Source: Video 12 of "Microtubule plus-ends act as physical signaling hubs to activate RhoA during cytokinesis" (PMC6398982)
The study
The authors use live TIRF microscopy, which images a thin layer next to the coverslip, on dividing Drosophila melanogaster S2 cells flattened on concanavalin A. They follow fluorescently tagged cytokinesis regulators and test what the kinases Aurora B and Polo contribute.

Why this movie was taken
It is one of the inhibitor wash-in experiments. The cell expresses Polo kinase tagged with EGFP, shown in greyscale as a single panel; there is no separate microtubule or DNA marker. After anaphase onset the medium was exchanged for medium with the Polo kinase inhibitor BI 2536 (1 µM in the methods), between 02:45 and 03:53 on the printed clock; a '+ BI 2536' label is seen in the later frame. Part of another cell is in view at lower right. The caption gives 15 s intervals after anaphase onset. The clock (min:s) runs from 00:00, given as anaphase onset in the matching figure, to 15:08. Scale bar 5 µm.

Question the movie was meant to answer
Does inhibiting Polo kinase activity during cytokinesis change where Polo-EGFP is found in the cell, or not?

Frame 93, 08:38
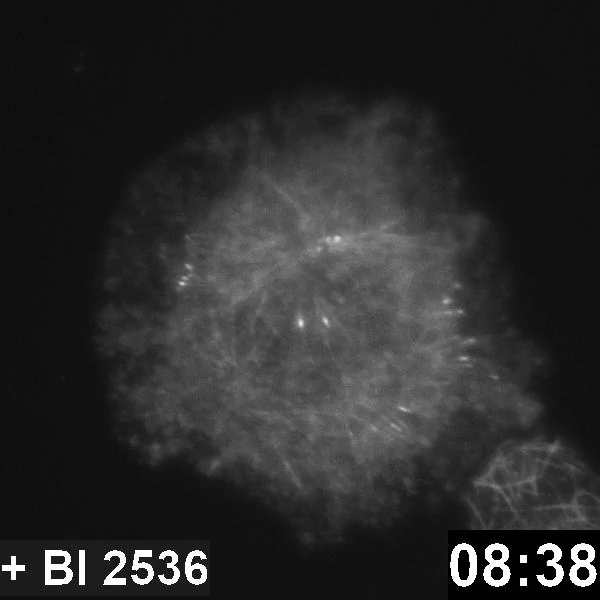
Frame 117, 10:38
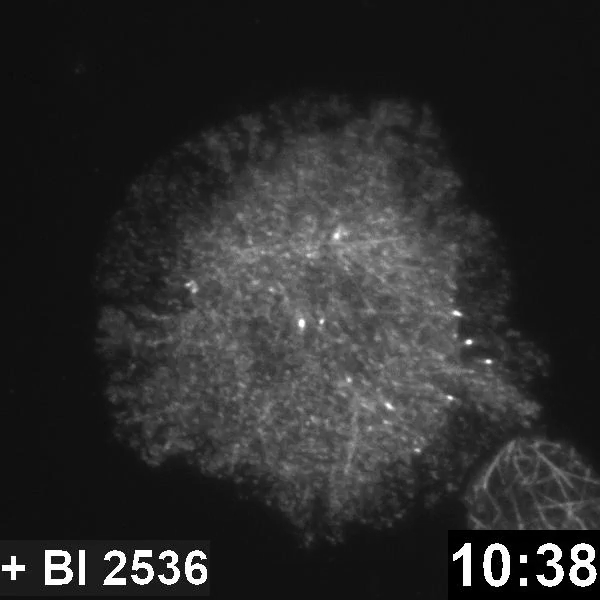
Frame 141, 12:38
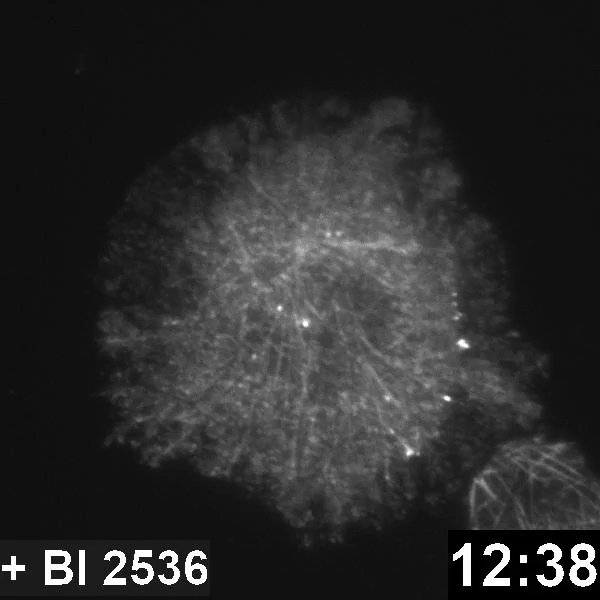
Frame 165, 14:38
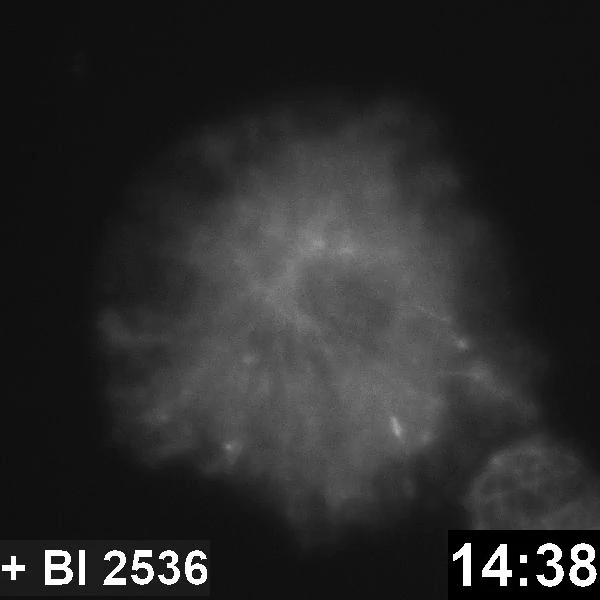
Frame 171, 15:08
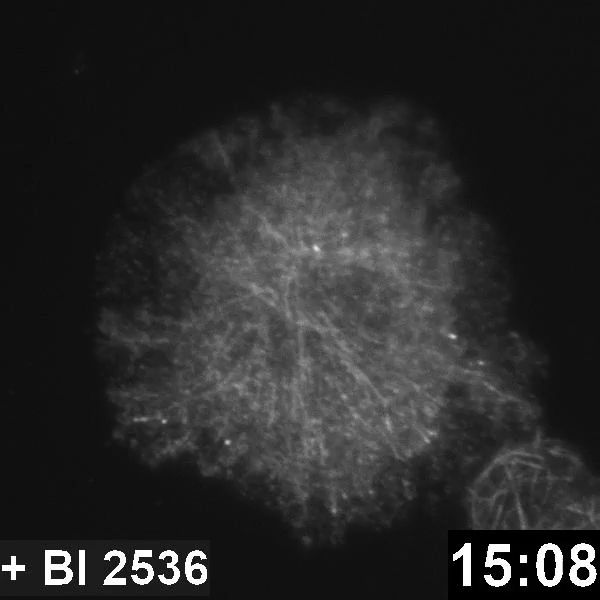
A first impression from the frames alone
A nearly stationary Polo site at the margin lasts about five minutes in BI 2536 while other tips turn over. Seen: a bright spot keeps almost the same position from about 08:53 to 12:53, and is probably still there at 13:53. It changes in brightness and sometimes splits, while spots around it come and go. Known: growing plus ends usually last seconds to tens of seconds. Inference: this is better explained by a stably captured microtubule end, or by a cortical patch repeatedly supplied by microtubules, than by one growing tip. Polo would then be held at a cortical platform without its own continuous activity, yet the site does not lead to an indentation. That would separate holding the platform from activating Rho.

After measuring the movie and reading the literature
A long-lived Polo spot is ordinary persistent contact
In one dividing fly cell treated with a Polo inhibitor, a bright Polo spot near the cell edge really does hold its place for at least four minutes, but two untreated cells of the same study have equally long-lived spots, and the paper already describes persistent microtubule-tip contacts that do not need Polo activity.

What this movie cannot test comes first: it has no tubulin, EB1 or Rho marker and is sampled every 15 s. The microtubule at this site, the drug's action in this cell and the state of Rho are therefore inferred.

After anaphase in flattened fly S2 cells, microtubule plus ends carry Polo and centralspindlin to the cell margin. The first reader saw one spot in a BI 2536-treated cell that stays while others come and go, and proposed a cortical Polo platform that does not need Polo activity.

The spot is real. It is present at 17 of 17 time points from 08:53 to 12:53 and moves 0.62 µm inward. Drift is below 2 pixels. Shuffled tip positions never give a run above 8, and a harder null that keeps tip spacing never above 9. A chance series of unrelated tips is rejected. Brightness cannot be used, because the display saturates from 10:23 to 12:38. Other marginal sites in this cell last about three to four minutes.

It is also ordinary. Marginal sites of at least 240 s occur in 3 of 5 other movies opened: untreated Videos 4 and 9, and BI-treated Video 13. One untreated Video 9 site is present at 69 of 69 points 5 s apart. Video 18 gives no clear repeat, and the pre-drug part of Video 10 is too short. After Aurora B inhibition in Video 10, bright tips drop from about 7-12 per frame to 0-1, so the detector does see loss. In Video 13, 3 of 4 MKLP1 sites are tubulin-rich compared with places equally far from the cell edge; the fourth is saturated and uninformative.

Against wider claims: slower movement here is not shared by two treated Video 13 sites. An earlier visit to the same place hints at a returning patch, but other margin positions also lose and regain spots. The lack of indentation is not firm, as the edge moves by about 0.5 µm with changing focus.

The paper already reports persistent CS-TIP contacts, their bundling at the equatorial cortex (Fig 4A), localisation of Polo and MKLP1 unaffected by BI 2536, and loss of Rho and ECT2 there. Separating assembly from signaling is the paper's own conclusion. All that is added is the dwell time of one site in one treated cell. Whether a single captured end, a bundle or a refilled patch holds the Polo stays open; a captured end or bundle is the likeliest reading (inference).

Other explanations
1. Cortical patch that outlives the ends and is refilled by them: about 13%. For: earlier occupancy and a gap of about 1.5 min; two-part shape. Against: other margin positions also show returns; a guiding bundle of microtubules would do the same; bundling of several tips, which the paper shows in Fig 4A, explains the two parts and growth.
2. Immobile debris or aggregate: about 3%. For: bright, slow. Against: appears, fades, splits and drifts inward.
3. Chance run of unrelated tips: under 2%. Against: both nulls.
Separate question, does BI 2536 lengthen or slow the contact: not supported. Movement here is 0.15 µm/min, against 0.28-0.40 in 3 untreated sites, but 0.29-0.30 in 2 BI-treated Video 13 sites. The sites were chosen as the longest in each cell, and one or two cells per condition cannot give a drug effect.

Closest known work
Nearest: PMC6398982 (source, passages opened). Same: persistent Polo-positive CS-TIP contacts over minutes, independence from Polo activity, loss of Rho and ECT2 in BI 2536, bundling of tips. Left as new: only a dwell time for one site in BI 2536.
PMC3325936 (passages opened): anillin or Ect2 depletion in human cells lowers microtubules and Plk1 near the cortex, a capture idea; no Plk1 inhibition.
PMC2680336 (passages opened): human Plk1 activity needed for Ect2 and RhoA; midzone-focused, no persistent plus-end site.
PMC1894651 (passages opened): Polo::GFP in fly cells, midzone recruitment by Feo/Klp3A; no plus-tip dwell time seen.
PMC4029619 (abstract in search only): peripheral microtubules at the equatorial cortex and myosin in fly spermatocytes; no Polo.

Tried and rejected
Repeated frames (removed); drift (at most 1.8 px); chance series of tips (two nulls); recurrence as proof of a patch (other positions also return); drug-specific slowing (Video 13 disagrees); presence or absence of a real indentation (0.5 µm, focus-limited); brightness history (saturated); random-point tubulin test (replaced by edge-matched test); MKLP1-tubulin co-fluctuation (inconsistent). Clock text tracks in Video 4 and midzone-end sites in Video 18 were not counted. Corrections to my first report: Video 18 is no longer counted as a repeat, 'none seen' after Aurora B inhibition in Video 10 is narrowed, and the probabilities now refer to exclusive readings.

